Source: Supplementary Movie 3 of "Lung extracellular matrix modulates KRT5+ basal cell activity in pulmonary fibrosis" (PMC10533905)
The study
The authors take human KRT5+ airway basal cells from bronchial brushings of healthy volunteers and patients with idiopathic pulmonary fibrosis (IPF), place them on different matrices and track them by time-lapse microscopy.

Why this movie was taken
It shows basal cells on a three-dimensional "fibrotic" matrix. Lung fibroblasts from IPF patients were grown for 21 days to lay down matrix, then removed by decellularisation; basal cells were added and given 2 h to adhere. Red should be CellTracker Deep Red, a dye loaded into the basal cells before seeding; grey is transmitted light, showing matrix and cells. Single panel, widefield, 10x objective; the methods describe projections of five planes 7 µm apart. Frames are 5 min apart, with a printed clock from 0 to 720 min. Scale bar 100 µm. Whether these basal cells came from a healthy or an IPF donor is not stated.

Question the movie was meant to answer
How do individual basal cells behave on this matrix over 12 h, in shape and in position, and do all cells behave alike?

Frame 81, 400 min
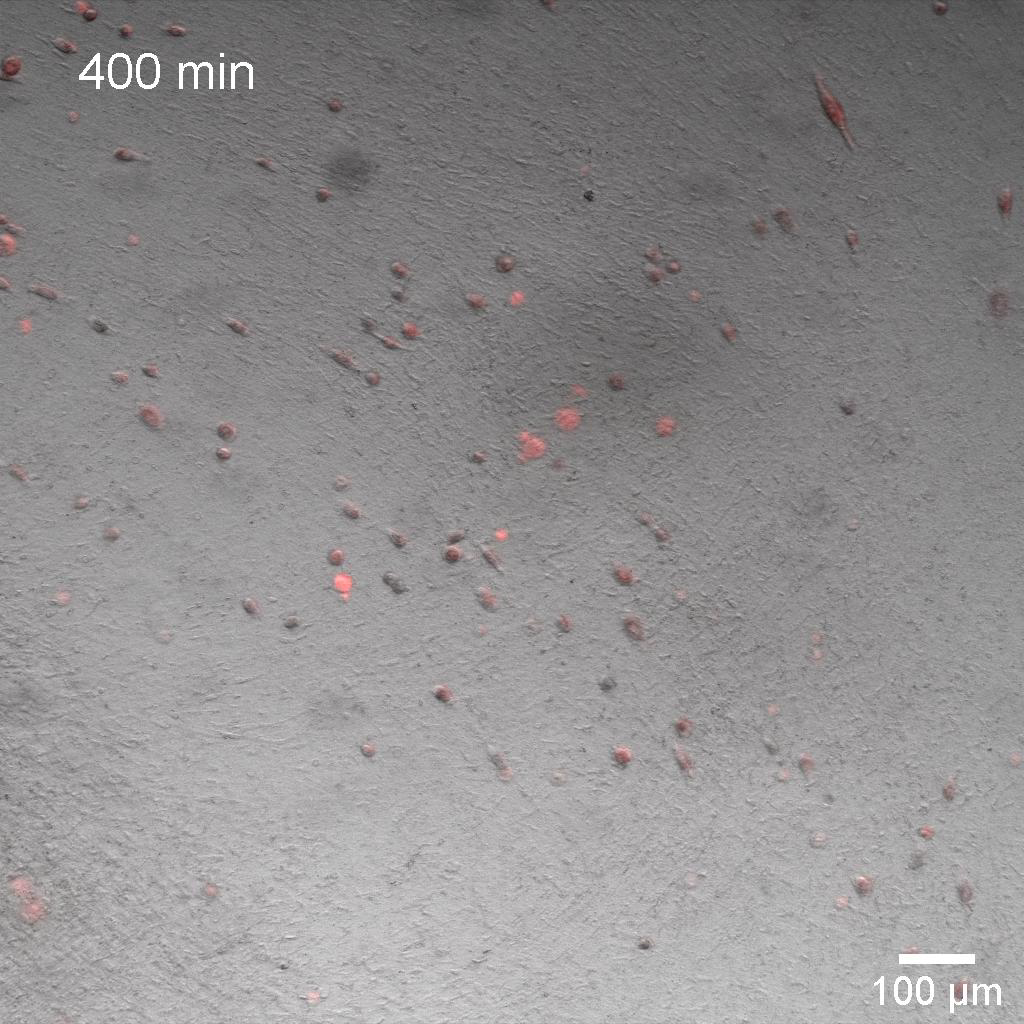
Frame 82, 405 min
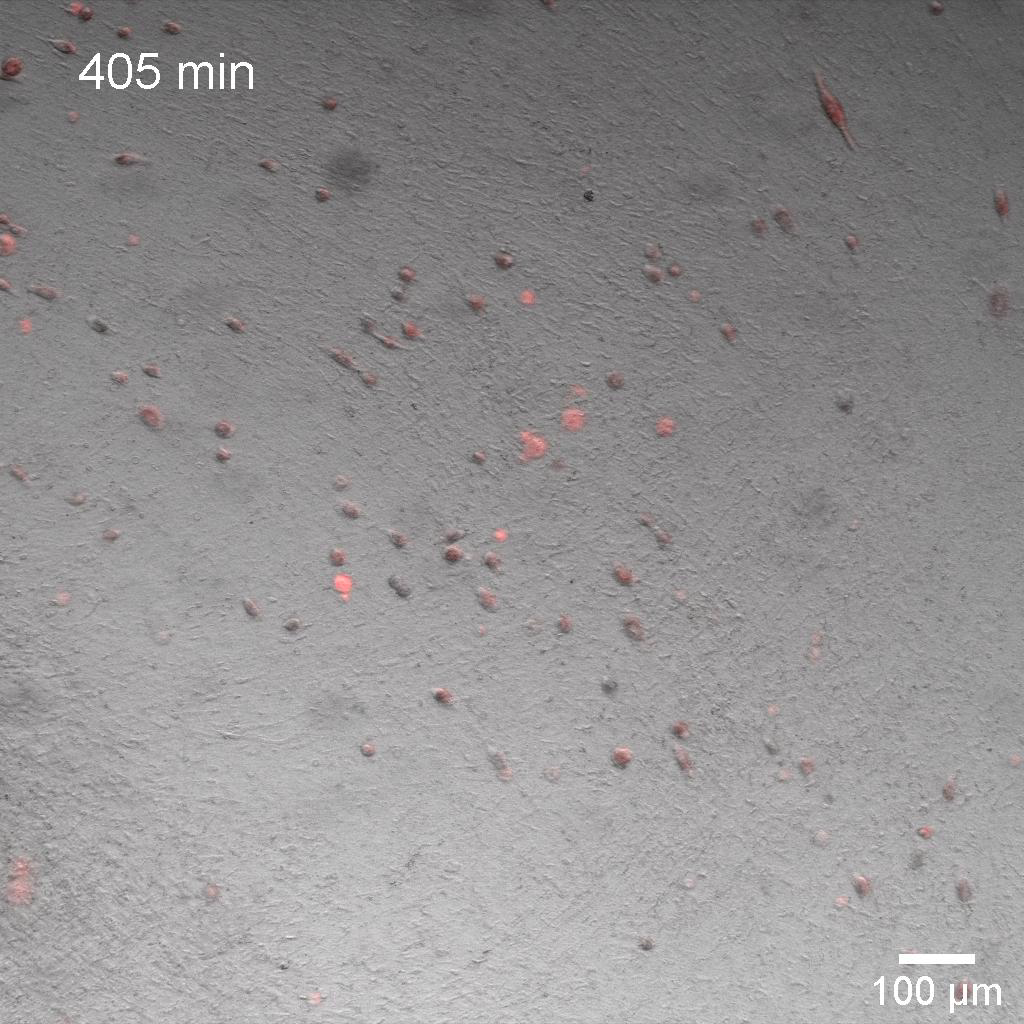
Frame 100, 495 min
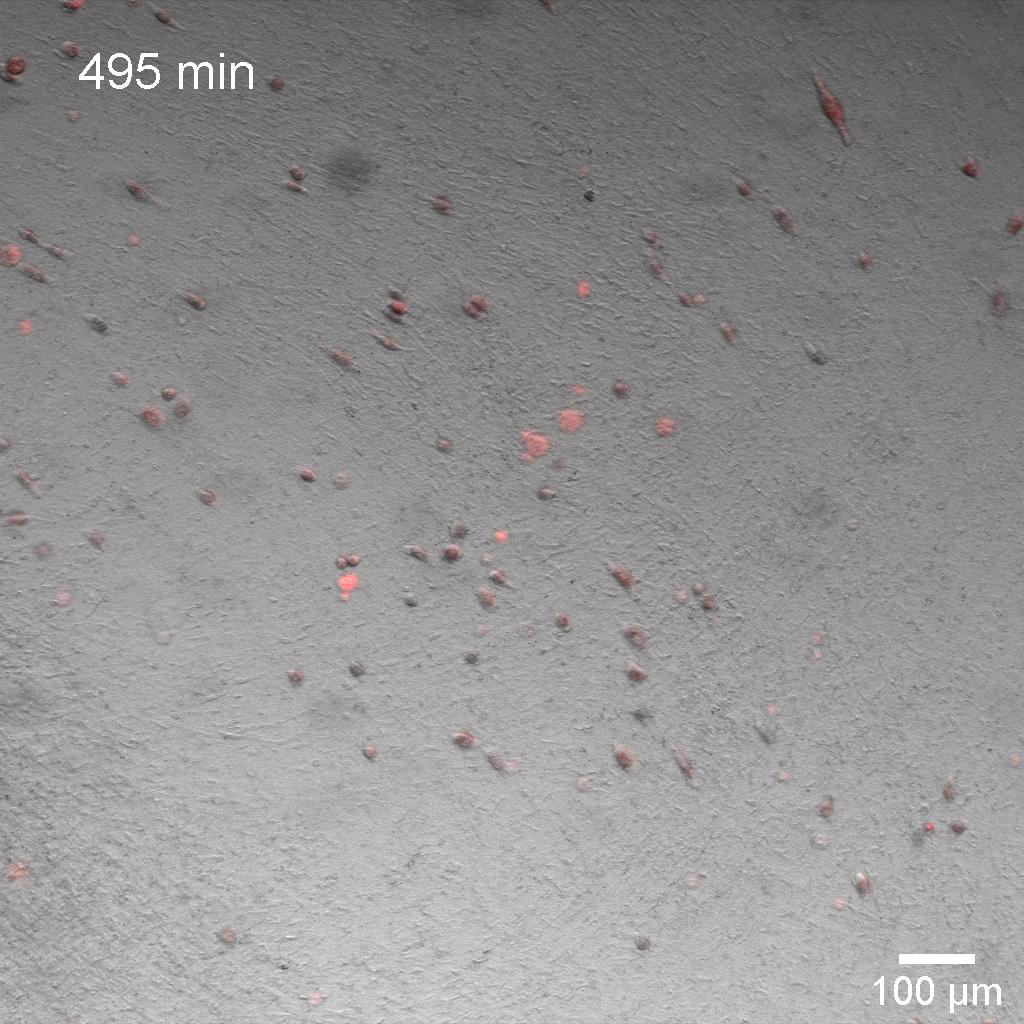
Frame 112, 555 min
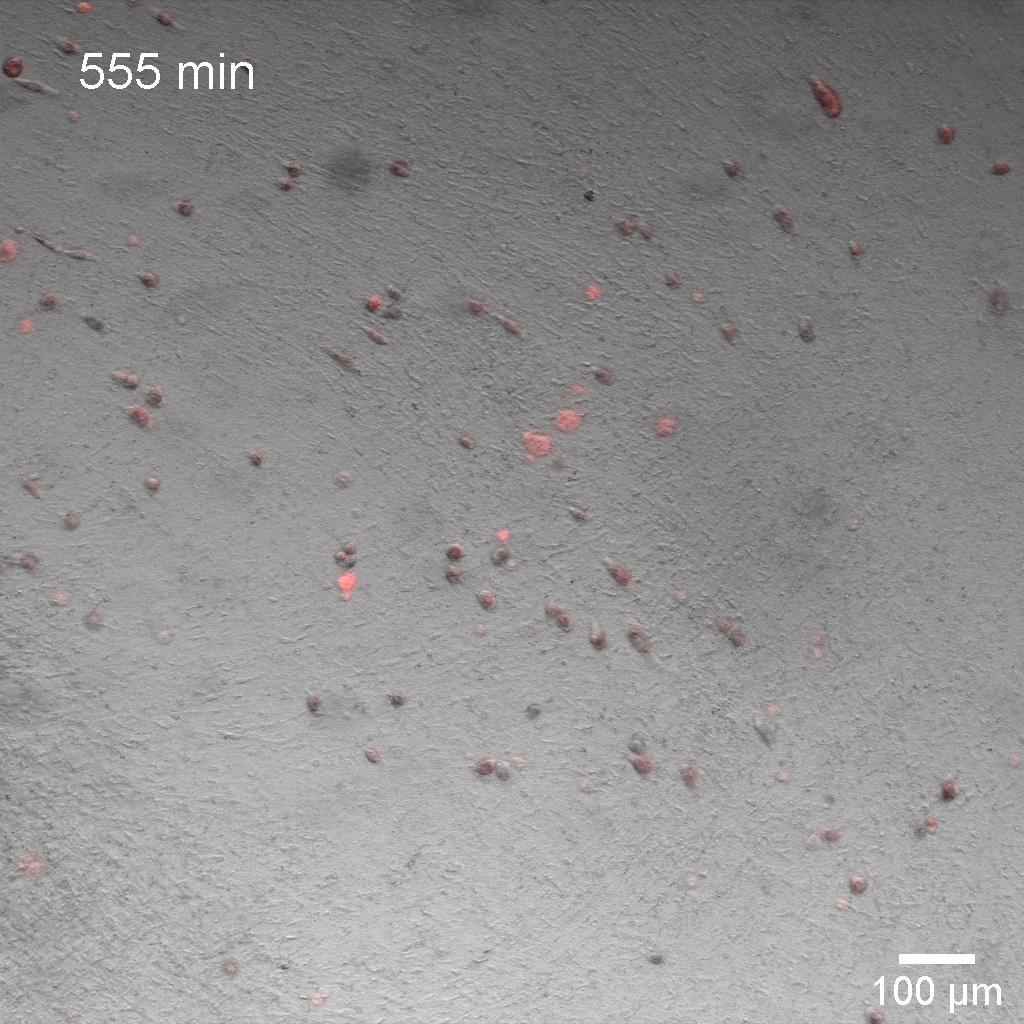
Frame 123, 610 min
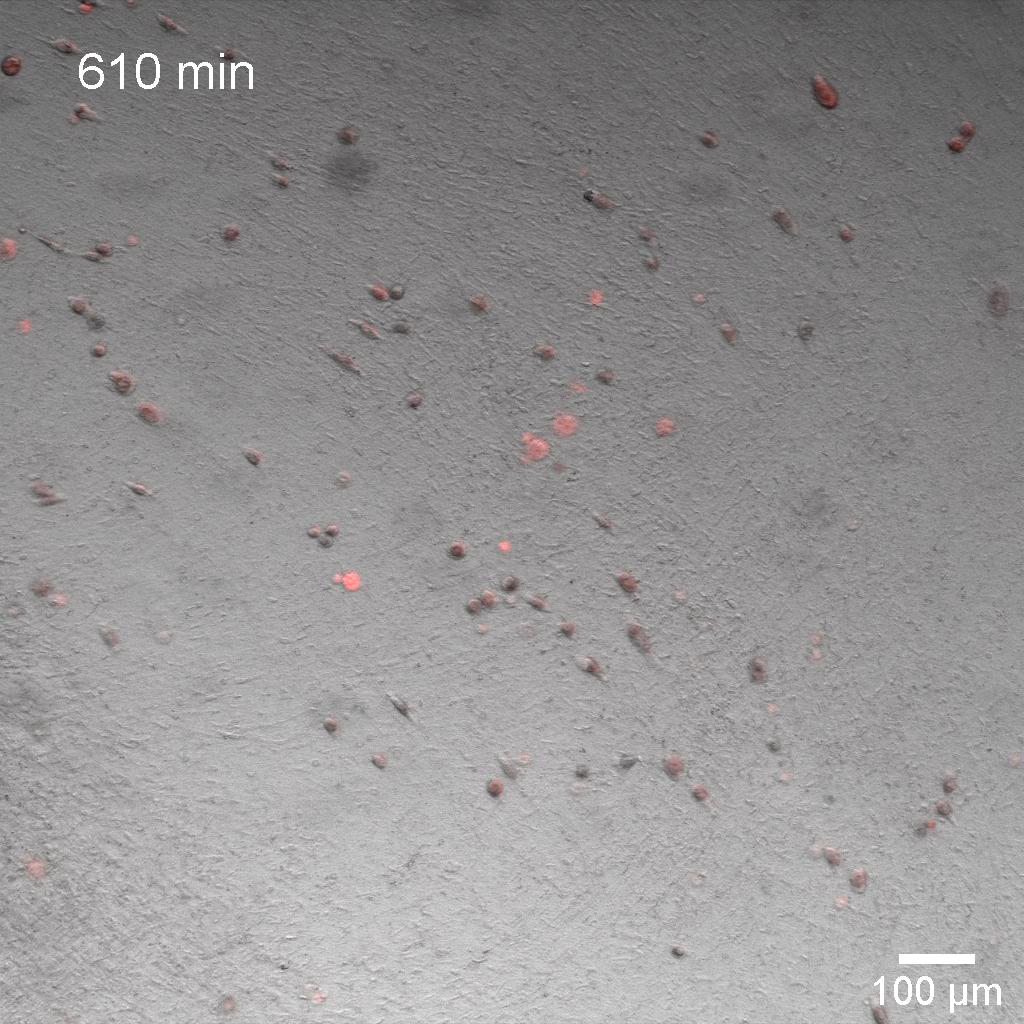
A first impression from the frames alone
Lobe rotation seems to stop for about 3 h while the body abuts other cells, and resumes as they move off. Seen: the small lobe keeps changing side before 400 min. In every contact-sheet close-up from 400 to 595 min it points downward, away from the cells touching or nearly touching the body from above. At 610 min it points left and at 615 min up, and the notes record nearly a full turn by 630 min. The restart comes as the daughters and immigrant shift to the upper left. The notes describe intermittent pivoting but not this long arrest or its timing. Inference: contact may block or quench the rotation, by steric hindrance, adhesion or loss of a free surface. A coincidence in one body is possible.

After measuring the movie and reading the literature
Spinning body pauses repeatedly, with or without neighbours
One bright two-lobed body on scar-like lung matrix stopped turning and moving for 3.5 hours while other cells lay beside it, but all three of its long stops began with no cell touching it, so contact with neighbours is not shown to be the cause.

What is not shown comes first: the cause of the stop is untested. There is one body, one long stop beside neighbours and one release, and no perturbation.

The question was whether a bright two-lobed body stops turning because other cells touch it. The stop is real. The small lobe stays near -93 ± 11 degrees from 395 to 605 min, no step exceeds 17 degrees, and the body shifts 2 px net. The same measurement sees turning before and after: median apparent steps of 87-120 degrees in the first five hours and four steps of about 100 degrees at 610-625 min. The first reader's description holds.

The contact explanation is not supported. All 3 of 3 long stops began with the nearest cell 17-36 µm away. The main one began as the body jumped to a new spot, 25 min before the gap reached its floor. At 255 min a cell passed at about 3 µm and the body kept turning. Of 44 close intervals 42 were still, but 39 of them are this single stop. Without it, over the period with neighbours in range, stillness is equal at 8-20 px (9 of 19) and 20-40 px (16 of 34), rho 0.10.

Some results favour contact. Without the main stop but over the whole movie, rho is 0.31, because only 7 of 42 far intervals are still; most are early, so time and distance cannot be separated. In all three long stops a cell drew nearer during the stop. The restart came 5-15 min after the gap passed 20 µm, though about 45 min after the last floor reading. Help in holding the body cannot be excluded.

The account I favour is a loosely held body that sticks at places on the matrix. Turning and displacement stop together (rho 0.78, partly swing), and each long stop has its own angle and place. Sticking is inferred. Slow loss of drive is a close rival, since stillness rises from 0.15 before frame 60 to about 0.6 later.

As a by-product, 44 of 46 steps between 15 and 120 degrees were clockwise; larger steps, 17 against 8, are ambiguous. Cilia could do this and airway-derived ciliated bodies are known to turn, but no cilia are seen and flow is not excluded.

Figs 4 and 5 plot centroid measures only, and the text read describes linear migrators and cells oscillating in place, not rotation. Movie 4 showed no persistently turning body among about 14 distinct objects sampled every 30 min, though two touching pairs changed orientation. This is a true but probably ordinary event.

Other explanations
1. Contact stops the rotation (first reader): about 0.2, mainly as help in holding or releasing. For: 42 of 44 intervals with gap under 8 px are still; overall rho 0.58, exceeded by none of 135 circular shifts; rho 0.31 without the main stop; restart soon after the gap passed 20 µm. Against: 39 of those 44 intervals belong to the one stop, and the other 5 are 3 still, 2 turning. With the main stop removed and only frames 45-79 and 122-145, rho is 0.10 (p = 0.46), and still fractions are equal at 8-20 px (9 of 19) and 20-40 px (16 of 34). 0 of 3 long stops began in contact; turning continued through the close pass at frame 52.

2. Growing adhesion or loss of drive with time: about 0.25. For: still fraction 0.15 in frames 1-59, 0.60 in 60-79, 0.61 in 122-145. Against: brisk restart of about 20 deg/min at frames 123-126.

3. What turns the body is unresolved. Cilia: a fixed sense fits, but none are seen; the fringe opposite the lobe is near compression noise and does not stand out in temporal variance, a test with no positive control. Flow or pushes: other loose bright bodies wander and lodge, but one sense over 11 h is less expected. Circling bleb or intracellular chirality: derotated outlines stay similar, which suits a rigid body without proving it.

4. Imaging artefact: below 0.03.

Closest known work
Nearest opened: PMC12467051 (AggreBots; passages): human airway spheroids turn and translate by cilia and rotate stably in gel. Same: airway-derived bodies whose turning and movement are coupled. Differs: engineered, multicellular, proven cilia.

PMC10811512 (Anthrobots; passages): airway-derived ciliated bodies move in circles, lines or wiggle, and behaviour may change on collision. Differs: 30-500 µm differentiated spheroids.

PMC12387757 (passages): nucleus and cytoplasm of isolated spread Caco-2 cells rotate clockwise at about 50 deg/h for over 8 h. Same: one sense. Differs: internal rotation, much slower.

PMC10259515 (abstract only): cell-pair rotation in zebrafish neuromasts.

One search for contact-stopped rotation found nothing relevant. Left as new: only a description of one turning body with three long stops; no mechanism.

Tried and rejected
First angle fit was contaminated by the red neighbour at some frames between 74 and 98; replaced by a fit on the connected outline. First neighbour measurement gave no output and was rewritten. The gap measure cannot see beyond about 60 px and has a floor of about 3 µm, so touching and nearly touching are not separated. Temporal variance as a test for beating cilia showed nothing but had no positive control. Tracks of other bright bodies jumped to neighbours, and rotation was not measured in them; the loose round body's track has mis-hits.

